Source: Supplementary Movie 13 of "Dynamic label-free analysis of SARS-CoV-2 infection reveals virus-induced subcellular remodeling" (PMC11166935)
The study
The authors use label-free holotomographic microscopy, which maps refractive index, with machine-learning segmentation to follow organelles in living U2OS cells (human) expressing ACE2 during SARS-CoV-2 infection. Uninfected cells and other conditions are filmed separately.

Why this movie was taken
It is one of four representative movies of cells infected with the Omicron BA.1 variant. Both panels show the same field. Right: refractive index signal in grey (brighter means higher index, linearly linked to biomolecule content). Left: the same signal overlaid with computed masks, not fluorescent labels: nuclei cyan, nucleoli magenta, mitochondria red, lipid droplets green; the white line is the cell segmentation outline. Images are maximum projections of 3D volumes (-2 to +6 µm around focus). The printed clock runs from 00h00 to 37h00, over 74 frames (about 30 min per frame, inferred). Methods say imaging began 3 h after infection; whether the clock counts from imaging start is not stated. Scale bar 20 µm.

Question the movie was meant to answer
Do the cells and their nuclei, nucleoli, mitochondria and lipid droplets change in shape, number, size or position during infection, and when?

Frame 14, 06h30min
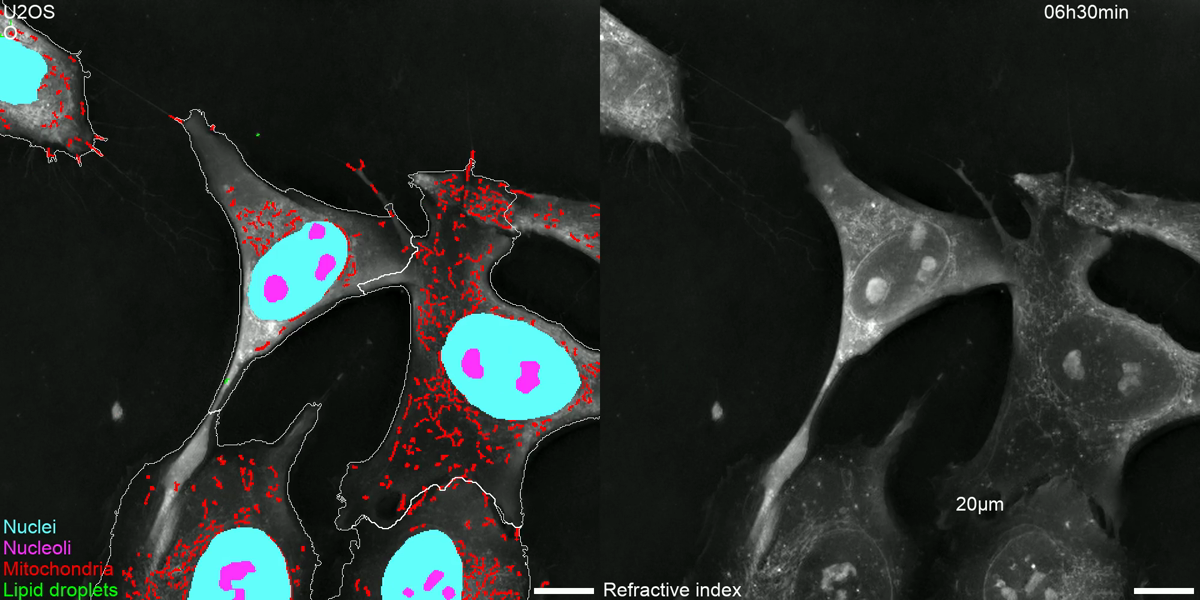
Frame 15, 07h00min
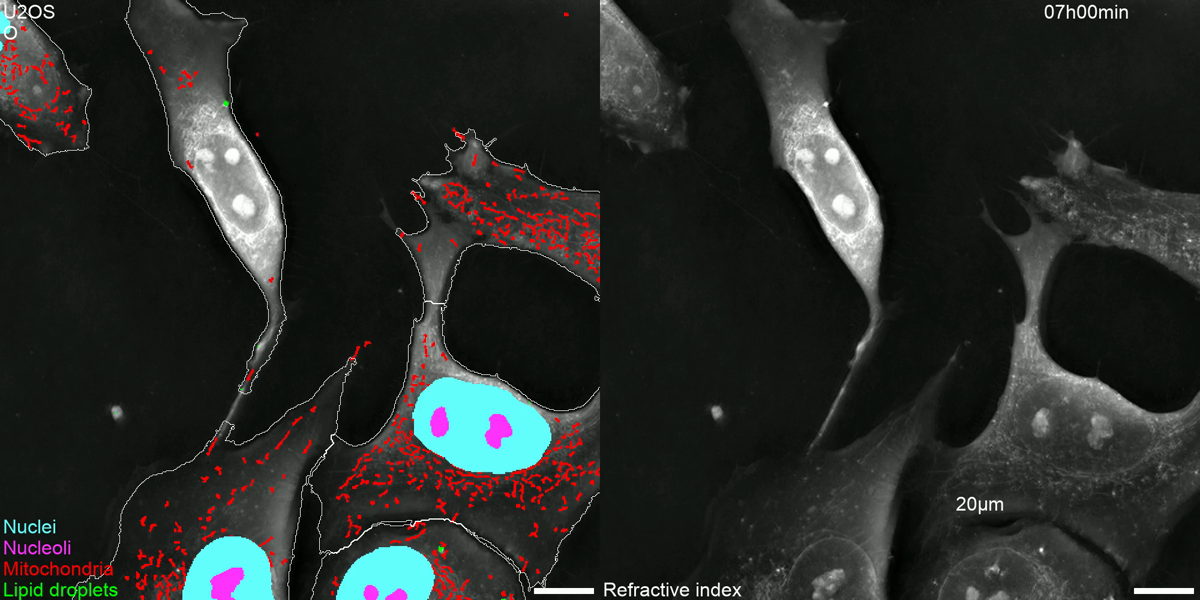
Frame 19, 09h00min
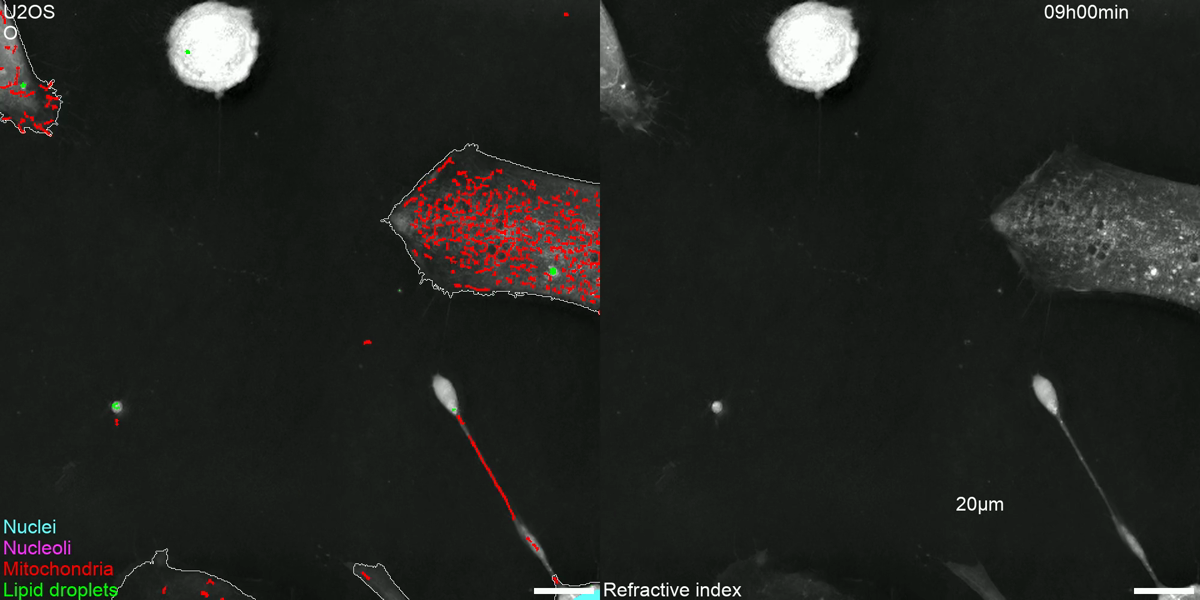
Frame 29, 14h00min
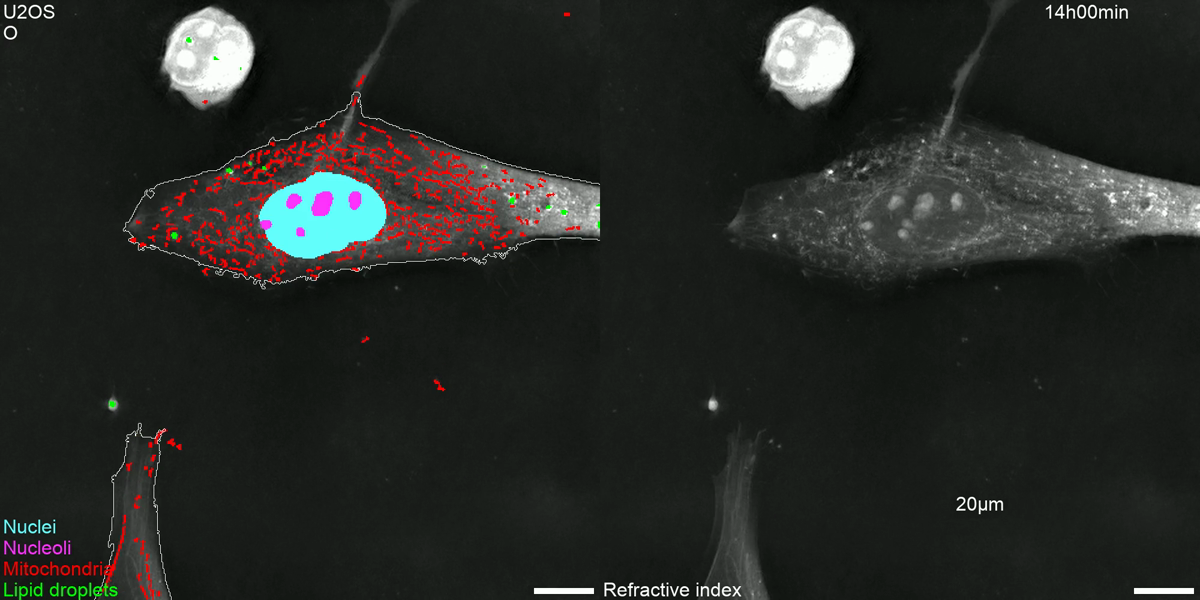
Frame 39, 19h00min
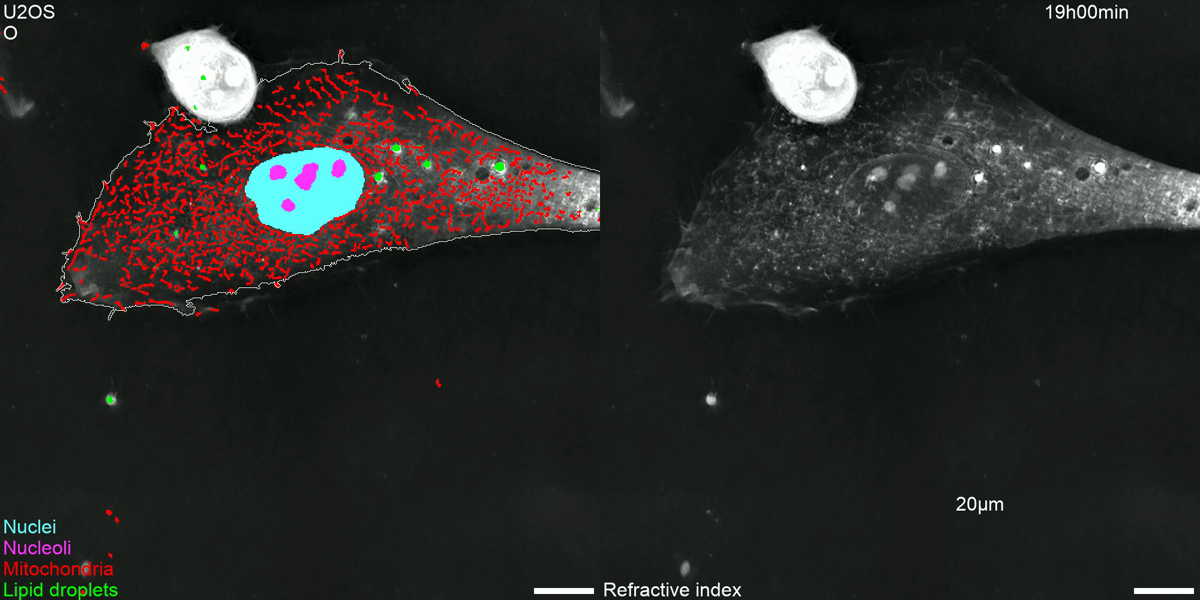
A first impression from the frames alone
An interphase-like cell stays round for more than ten hours with its nucleus intact, neither divides nor dies, and then joins its neighbour. Seen: the cell is a sphere by 08h00. A nucleus with dense nucleoli can be seen at 08h00, at 14h00, intermittently later and clearly at 19h30. No division or blebbing is visible. The cell turns drop-shaped and contacts the spread cell at 19h00. Known: normal mitotic rounding usually lasts about an hour or so and dissolves the nuclear envelope and nucleoli. Inference: this is probably loss of adhesion or contraction without mitosis, possibly due to infection stress. Prolonged rounding may be a reversible state that precedes fusion rather than a step toward death. Mitotic arrest with slippage is not excluded between about 09h00 and 10h30, when the nucleus was hidden.

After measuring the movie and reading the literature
Rounded, undivided cell later fuses with its neighbour
In a culture exposed to Omicron, one cell balled up for about eleven hours without visibly dividing or dying, kept its nucleus, and merged with a spread neighbouring cell about an hour and a half after that neighbour first touched it.

One cell in this Omicron movie does what the first reader described. It is elongated at 07h30, a sphere by 08h00 with fibres trailing towards its earlier place, and a disc in all 22 frames to 18h30 (about 28-30 µm). At 19h00 it becomes drop-shaped. The complete sequence was seen once, in 1 of 6 movies.

A nuclear rim or round nucleoli can be recognised in most of these frames after stretching the contrast. Bright cytoplasm hides it at 09h00-10h00, 12h00 and 17h30, and the 10h30-11h30 frames are weak. The unseen interval is therefore under two hours, or under four on a strict reading. A metaphase plate is recognisable in another round cell (Movie 14), but the most saturated frames here could hide one. Against mitosis, one cell and one nucleus remain, of about 550-590 µm2 before and 600-630 µm2 after. Non-mitotic rounding is thus likely, not proven.

The ending is very probably fusion. For about seven hours the sphere sat 12-21 µm from a spread neighbour. The neighbour's edge reached it at 19h00; by 20h30 the separate bright body was gone and its nucleus lay in one shared outline. It flattened only once touched, so the movie does not show rounding as a reversible step that prepares fusion.

Whether infection caused the rounding is untested; this cell carries no marker. Round objects lasting four hours or more occur in both other Omicron movies and one of three mock movies. In Movie 14 an edge cell stays round for some 16 h without re-spreading. In Movie 15 a rounded cell with a visible nucleus flattens against neighbours after about 4 h, next to a plainly dead, blebbing cell. The mock example lasts 4 h but blebs and shrinks. The tendency is towards Omicron, yet one object per movie is not a comparison.

The paper reports syncytia and nuclear clustering but, in the text and figures examined, no such rounded history. Its segmentation gives this cell no outline in frames 16-38 and no nucleus in 18-39, and Supplementary Fig 6 likewise leaves a bright round cell unsegmented. Such cells may therefore drop out of per-cell data (inference). Interphase rounding by loss of adhesion is known (PMC10165398), as is spike-driven fusion. This is a single new combination of known events.

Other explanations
1. Mitotic arrest with slippage, about 10%. For: round, bright; nucleus unseen for 2 h (4 h on a strict reading). Against: round nucleoli before and after, single nucleus, no micronuclei, no doubling.
2. Ordinary mitosis in the gap, under 2%. Against: one cell, one nucleus throughout.
3. Dying cell engulfed by its neighbour, about 7%. For: very bright, immobile. Against: no lasting blebs or shrinkage, unlike the blebbing dead cell in Movie 15 and the shrinking mock cell; nucleus normal in the cluster afterwards.
4. Neighbour only slides over or under it, under 5%. Against: bright body gone, one outline.
5. A different cell drifted in between frames 16 and 17, about 5%. Against: only bright cell there, fibres point to its former place.
6. Saturation or display artefact: hides the nucleus in 5 frames but cannot create the shape.

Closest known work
PMC10165398 (opened in passages) is nearest: interphase HeLa cells round after partial de-adhesion, with retraction fibres, and can re-spread. Same: rounding without mitosis. Differs: Accutase-induced, no virus, no fusion. PMC11166935 (source, opened): same fusion and nuclear clustering, no rounded-cell history. From search results only, not opened: PMC8104966 and PMC10507024 (spike/ACE2 contacts start fusion), PMC8384103 (death of syncytia), PMC8552732 (rounding as a virus effect in amoebae). Left as new: only the order and duration of these two known events in one cell.

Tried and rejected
Long mitotic arrest: contrast stretching of each frame and nuclear area make it unlikely; the plate control shows the saturated frames cannot exclude a plate. Infection specificity: uniform tracking in 3 Omicron and 3 mock movies leans towards Omicron but is not a test. Mock comparator: the 4 h mock cell blebs and shrinks, so it is not proof that healthy mock cells round for hours (correction to my first report). Reversibility: not shown in the main cell; Movie 15 gives one shorter, attached, edge-cropped case. The detector misses non-circular or touching cells, and Movie 14 holds 65 unique frames of 120. Decisive and not possible here: DNA, lamin, viability and spike reporters, more wells, Syncytin-1 movies.

